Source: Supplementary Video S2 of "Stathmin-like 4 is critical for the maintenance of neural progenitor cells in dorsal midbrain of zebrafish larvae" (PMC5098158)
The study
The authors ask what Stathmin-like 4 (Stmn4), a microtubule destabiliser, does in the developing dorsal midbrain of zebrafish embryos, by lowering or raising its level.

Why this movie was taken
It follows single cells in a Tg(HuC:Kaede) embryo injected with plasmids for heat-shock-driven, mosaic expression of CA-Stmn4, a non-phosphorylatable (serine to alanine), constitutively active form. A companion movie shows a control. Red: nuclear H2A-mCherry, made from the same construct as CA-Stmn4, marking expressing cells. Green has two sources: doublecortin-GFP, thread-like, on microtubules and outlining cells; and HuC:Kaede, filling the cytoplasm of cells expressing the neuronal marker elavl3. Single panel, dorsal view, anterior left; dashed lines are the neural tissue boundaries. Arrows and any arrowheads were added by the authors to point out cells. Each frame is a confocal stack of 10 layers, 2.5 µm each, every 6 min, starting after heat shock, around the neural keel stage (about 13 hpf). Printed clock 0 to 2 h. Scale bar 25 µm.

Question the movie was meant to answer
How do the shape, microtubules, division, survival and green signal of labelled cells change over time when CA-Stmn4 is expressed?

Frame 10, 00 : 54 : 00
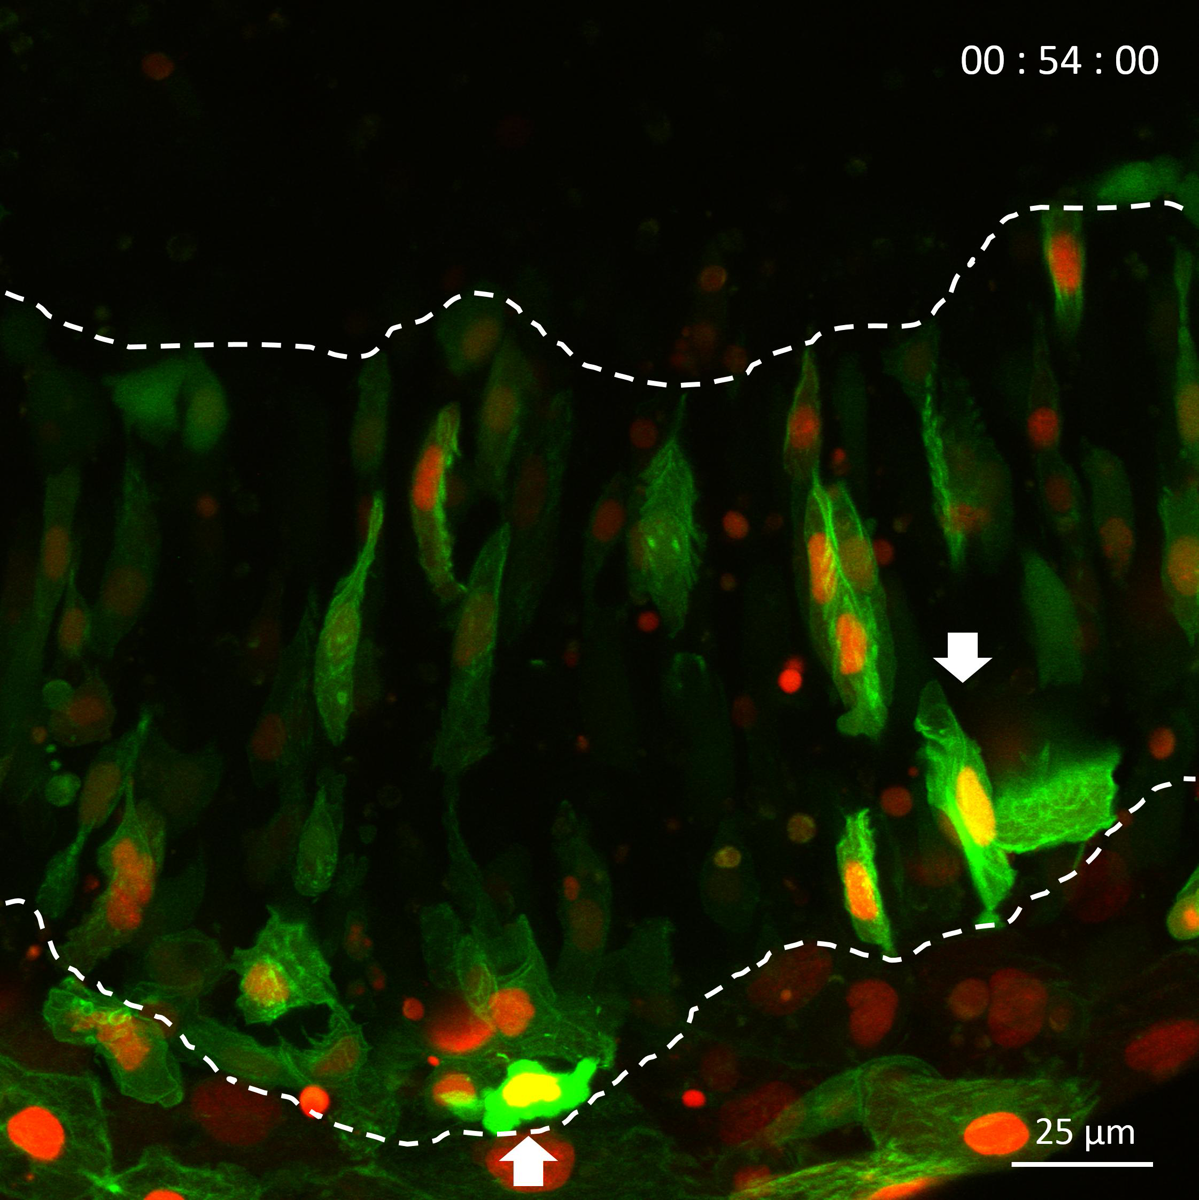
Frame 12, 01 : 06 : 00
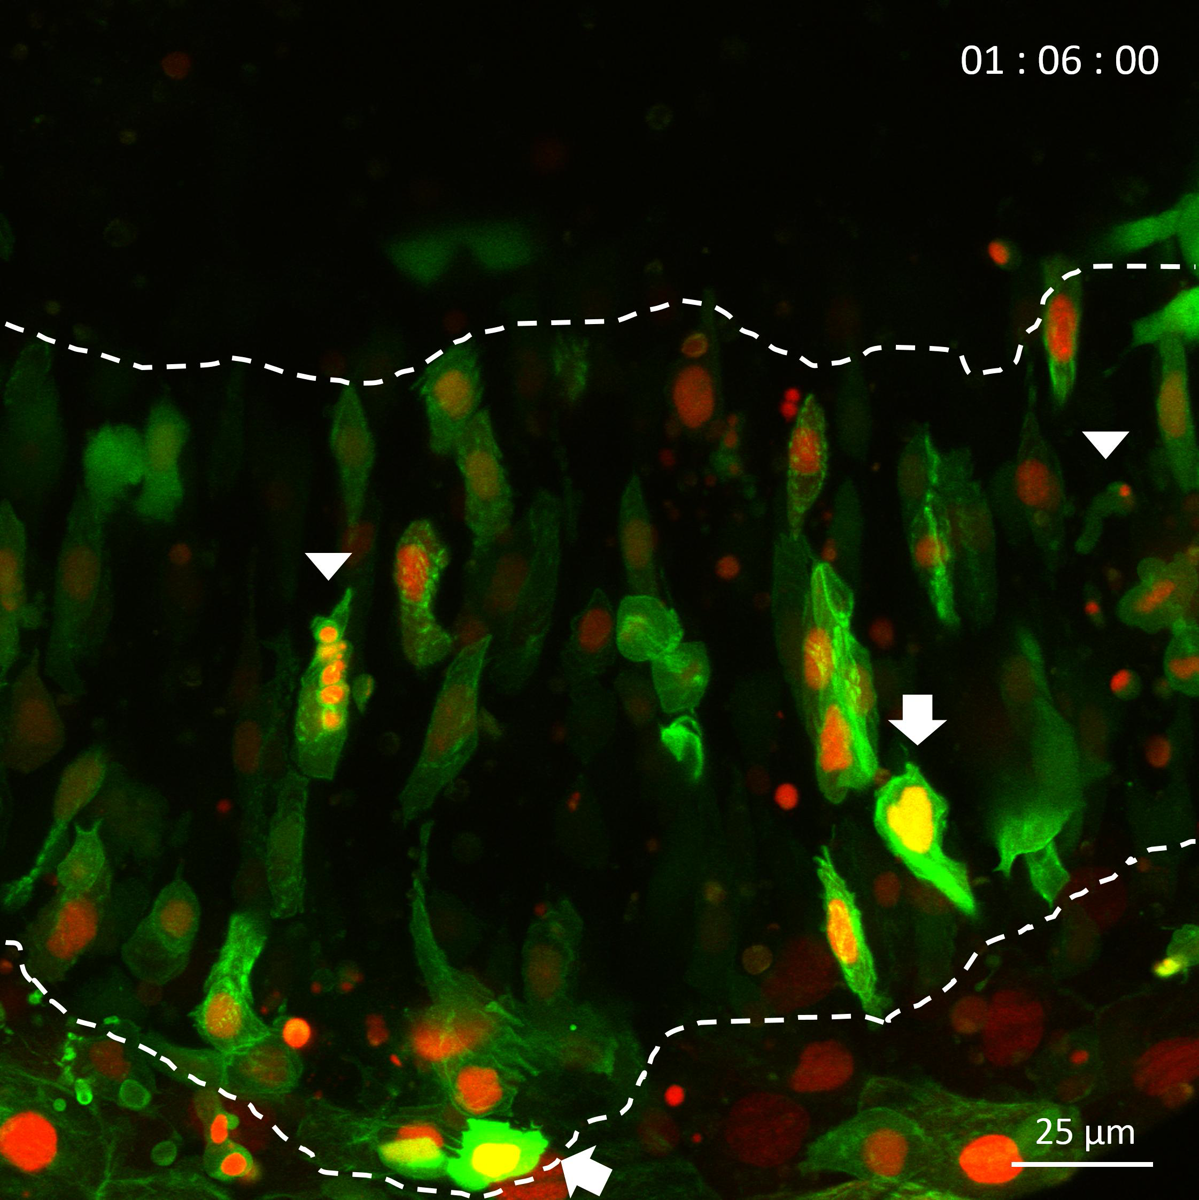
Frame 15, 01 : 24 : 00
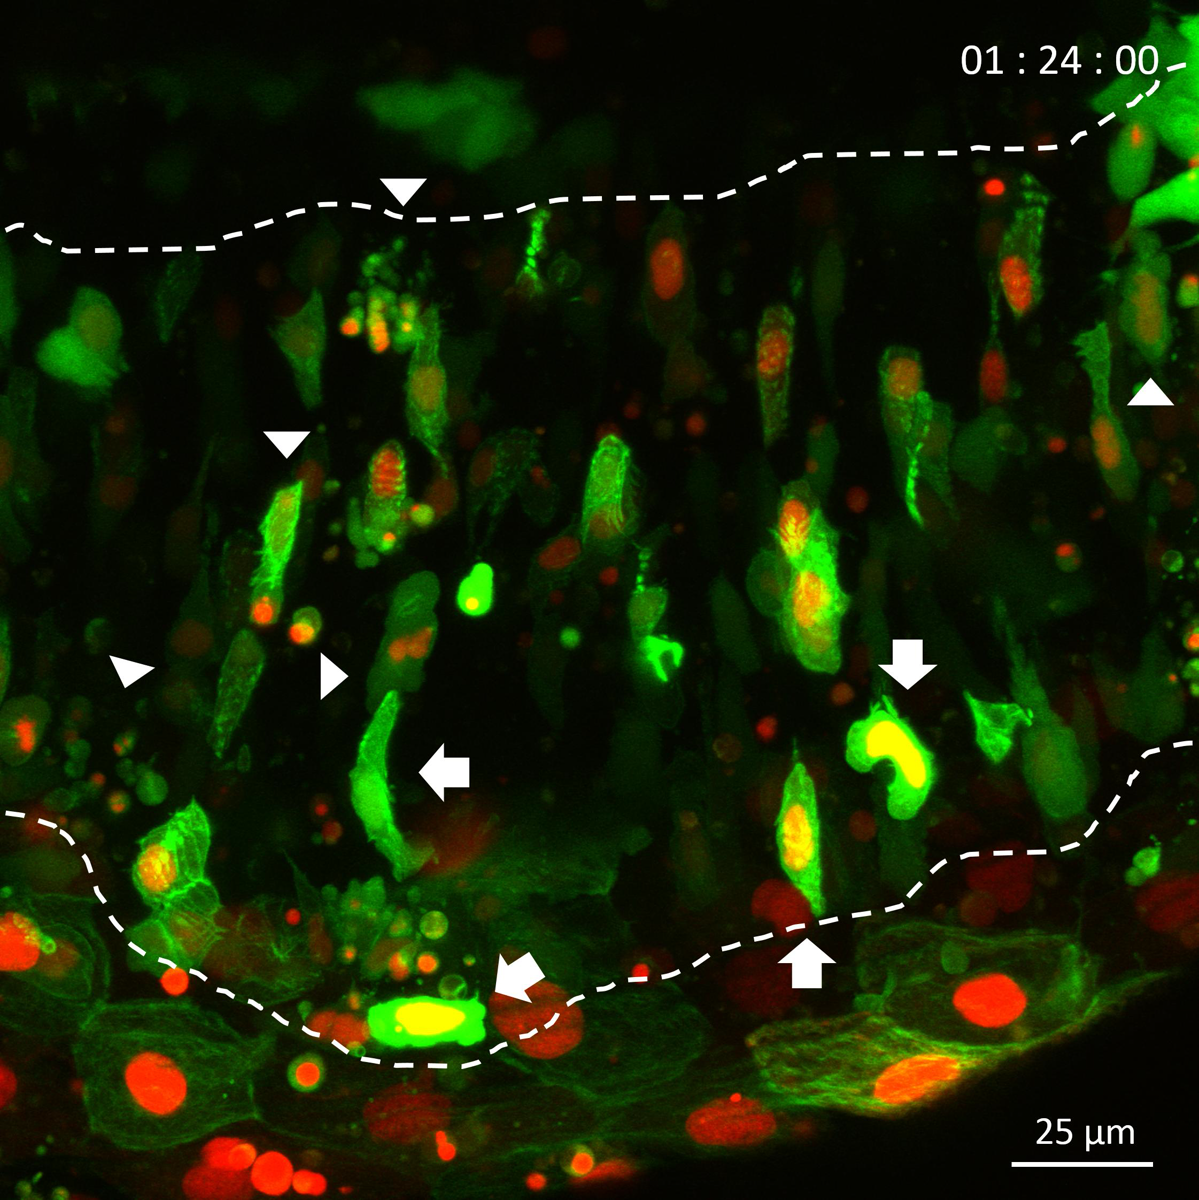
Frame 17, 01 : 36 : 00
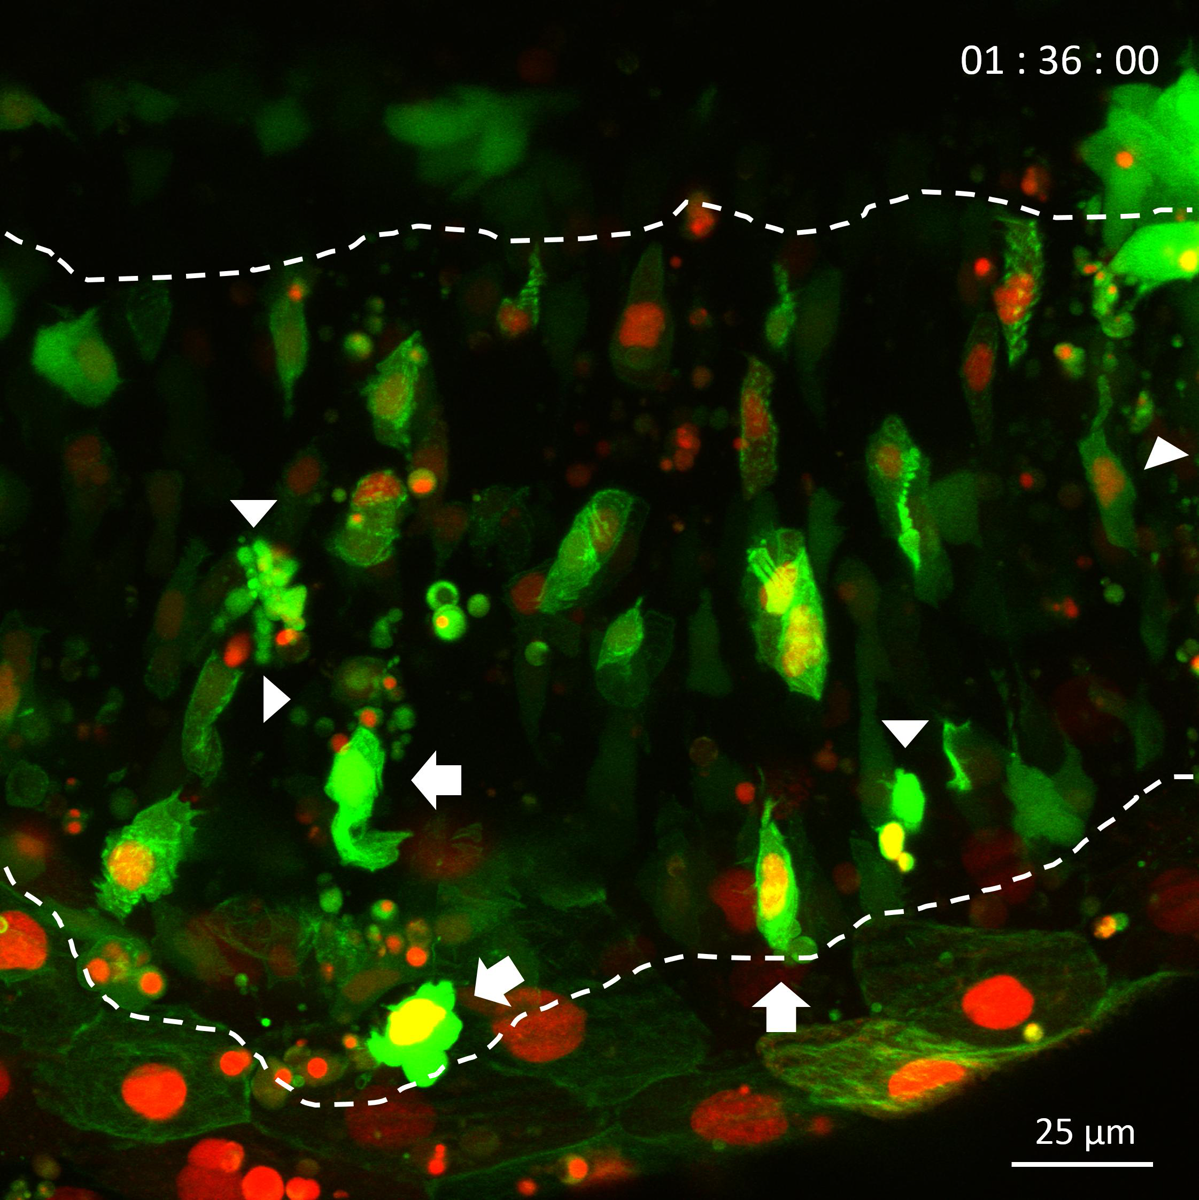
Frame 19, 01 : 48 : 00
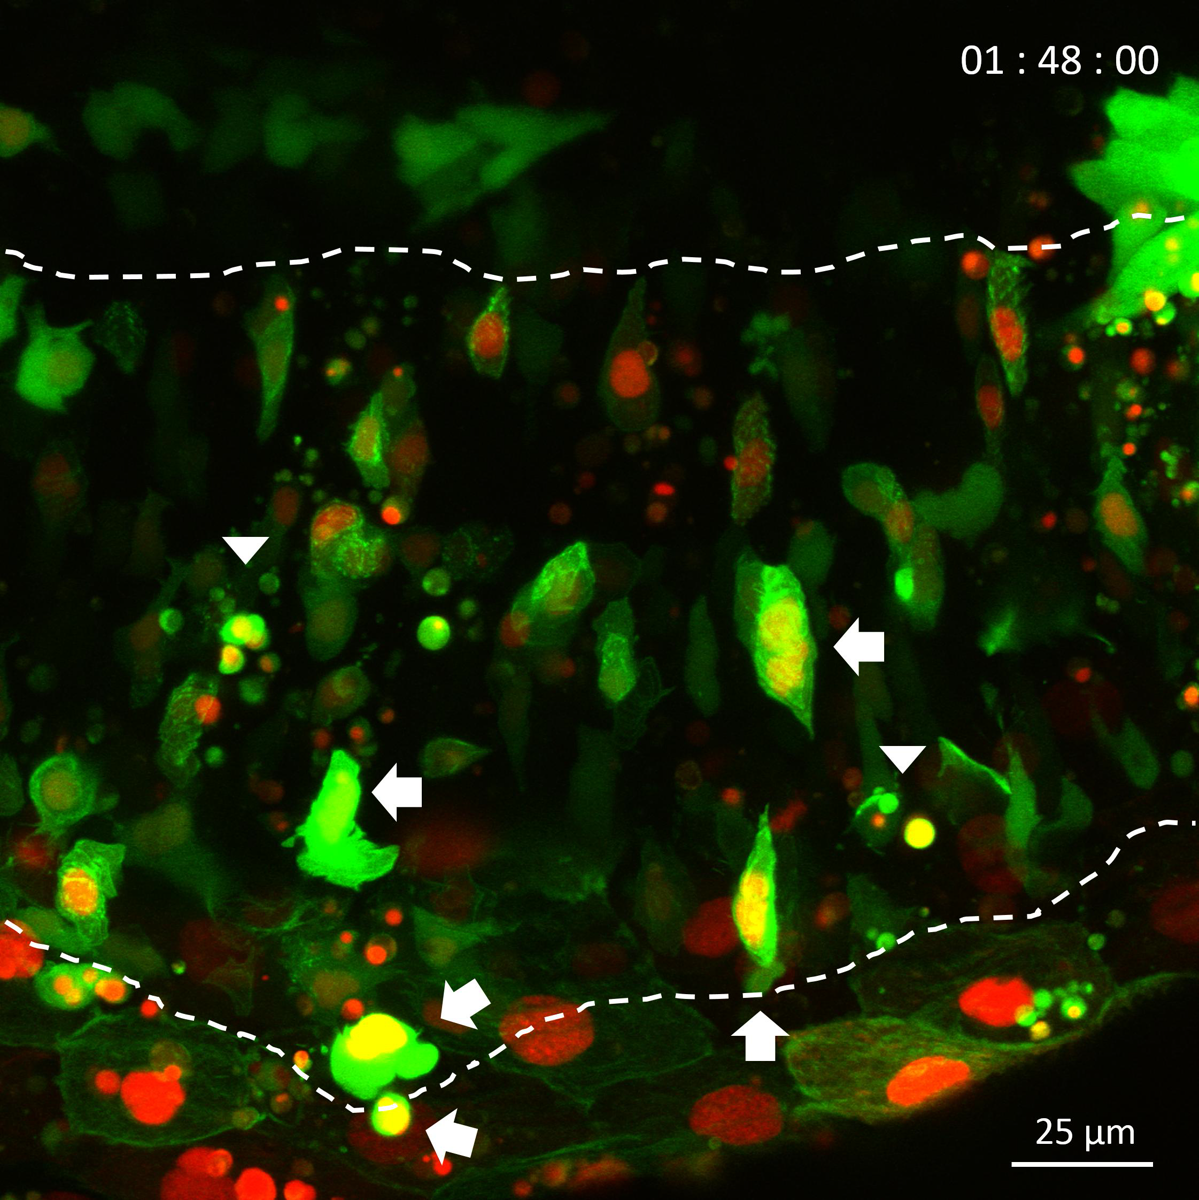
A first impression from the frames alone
A process keeps a regular zigzag or corkscrew microtubule pattern for about 40 min. Seen: a slender doublecortin-GFP strand becomes serrated at about 54-60 min, looks like a twisted braid with evenly repeated teeth at 72-78 min, and is still zigzag at 90-96 min. A nearby mid-keel cell also shows repeated transverse ribs along one side at about 60-72 min. This differs from the irregular beading and separation of the first arrowed cell's process. Inference: microtubule bundles, perhaps stiffened by doublecortin, may buckle or coil as the cell around them shortens, so the shape would record compression rather than simple loss of microtubules. Regular blebs along a thin process or fine retraction fibres could look similar in projection.

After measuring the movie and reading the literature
Zigzag strand probably reflects coarse optical slicing
One thin cell process in this zebrafish brain movie looks like a corkscrew for a few frames, but this probably comes from flattening widely spaced optical slices through a sloping process; the original slices, which would decide it, are not available.

The test that would settle this, placing each tooth in its own optical layer, cannot be run: only the flattened movie was released. What follows is a best judgement on one strand in one embryo.

Neural keel progenitors are long, thin cells that tilt in depth as the keel folds, and this movie views them from above through ten layers 2.5 µm apart. The strand is real. It is lightly broken at frame 9, dashed at 10-12, toothed at 13-14 and zigzag or beaded at 15-17. At frame 14 it has seven peaks about 2.3 µm apart with deep gaps, well above pixel noise. But only 3 of 8 usable frames have fairly even spacing, and filtered noise is as even in 22% of runs. Tooth positions also do not carry over between frames: 0 of 7 pairs matched above chance, while a positive control was recovered. So a single pattern kept for forty minutes is not confirmed.

I favour coarse slicing, at about 65%. A simulated straight sloping ribbon, cut every 2.5 µm and flattened, gives slanted bars at nearly the frame-14 spacing; a flat one gives none. That shows it could happen, not that it did. Barbs or dashes appear within frames 9-10 in all four objects I followed, among them the stepped edge of a diffusely filled neighbour, which is not a microtubule pattern. Those objects were chosen because they showed it. A bright cell later emerges at the strand's lower end, from which I infer that the process slopes steeply.

Several results go against me. In the control movie only 2 of 30 cell crops clearly show stacked lines, and none a corkscrew, compared with about 3 of 20 in main frame 13; the count was by eye. Simple slicing should give even spacing, which was not shown. The trace on the left cell's edge did not pick up its barbs. The section thickness is unknown, and thick sections would blur the bars.

Real beading or retraction (about 20%) may explain the blobs at frames 17-18. Buckled microtubules (about 10%) are known in other cells (PMC3187798), but no continuous wavy path is resolved here. Motion during the scan is too small, about 2.4 px per layer.

The passages read do not mention the pattern; Figure 5k contains the strand unmarked, and Figure 4 has no microtubule detail. False structure from projection is already documented (PMC5499208). The use is a caution: ribbed microtubules in this movie should be checked in the stack before being read as biology.

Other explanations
A. Real beading, blebbing or retraction, alone or added to slicing (about 20%). For: blobs at frames 17-18, uneven spacing, more ribbed cells in the CA-Stmn4 movie. Against: frames 13-14 show slanted bars, not round beads. Needs a membrane marker; not runnable. 
B. Buckled or coiled microtubule bundles under compression (about 10%). For: short-wavelength buckling is described in cells (PMC3187798), and the strand shortens. Against: no continuous wavy path is resolved, teeth do not persist in 0 of 7 frame pairs above chance, spacing not above noise. Needs fine z-steps or myosin inhibition; not runnable. 
C. Motion during stack acquisition as main cause (about 5%). Drift of about 24 px per 6 min gives at most about 2.4 px per layer, against a 12.8 px pitch. It may still offset the bars.

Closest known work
PMC5499208 (passages opened), nearest: maximum intensity projection has a discontinuous depth map and can give an artificial image and wrong interpretation. Same: false structure from projection. Differs: not this coarse-step tooth pattern, not these cells. Nothing of biological substance is left as new. 
PMC3187798 (passages opened): microtubules buckle at short wavelength in living cells. Same: the first reader's mechanism. Differs: single resolved filaments. 
PMC5098158 (source, passages opened): fragmented microtubules under CA-Stmn4; no zigzag. 
Six searches found no paper on corkscrew doublecortin-GFP bundles in neural keel cells; other hits were not opened.

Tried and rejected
1. Whole-frame rib index against drift: main rho -0.54 (p 0.02), control 0.39 (p 0.13). The main result goes against a drift cause, but the index is confounded by cell rounding and epidermal cells. 
2. Even spacing as evidence for either coil or slicing: not above noise, P = 0.22. This counts against both. 
3. Edge trace of the left cell at frame 10 found 2 peaks only, so its barbs rest on the eye. 
4. Control cell band trace gave 4 peaks at frame 11 (11-16 px) but irregular or few at 9 and 10. 
5. Tooth persistence: 0 of 7 pairs; limited power if the process deforms unevenly or traces err. 
6. Cell count: done by eye, unblinded; the main sheets kept only the 20 leftmost objects, so the strand was not among those counted. 
7. Splices: large shifts at 4-5 and 14-15 (main) and 6-7, 12-13, 20-21 (control) look like re-centring, perhaps with refocusing; no consecutive pair correlates above 0.88, so no repeated frame. The onset at 9-10 is not at such a jump.

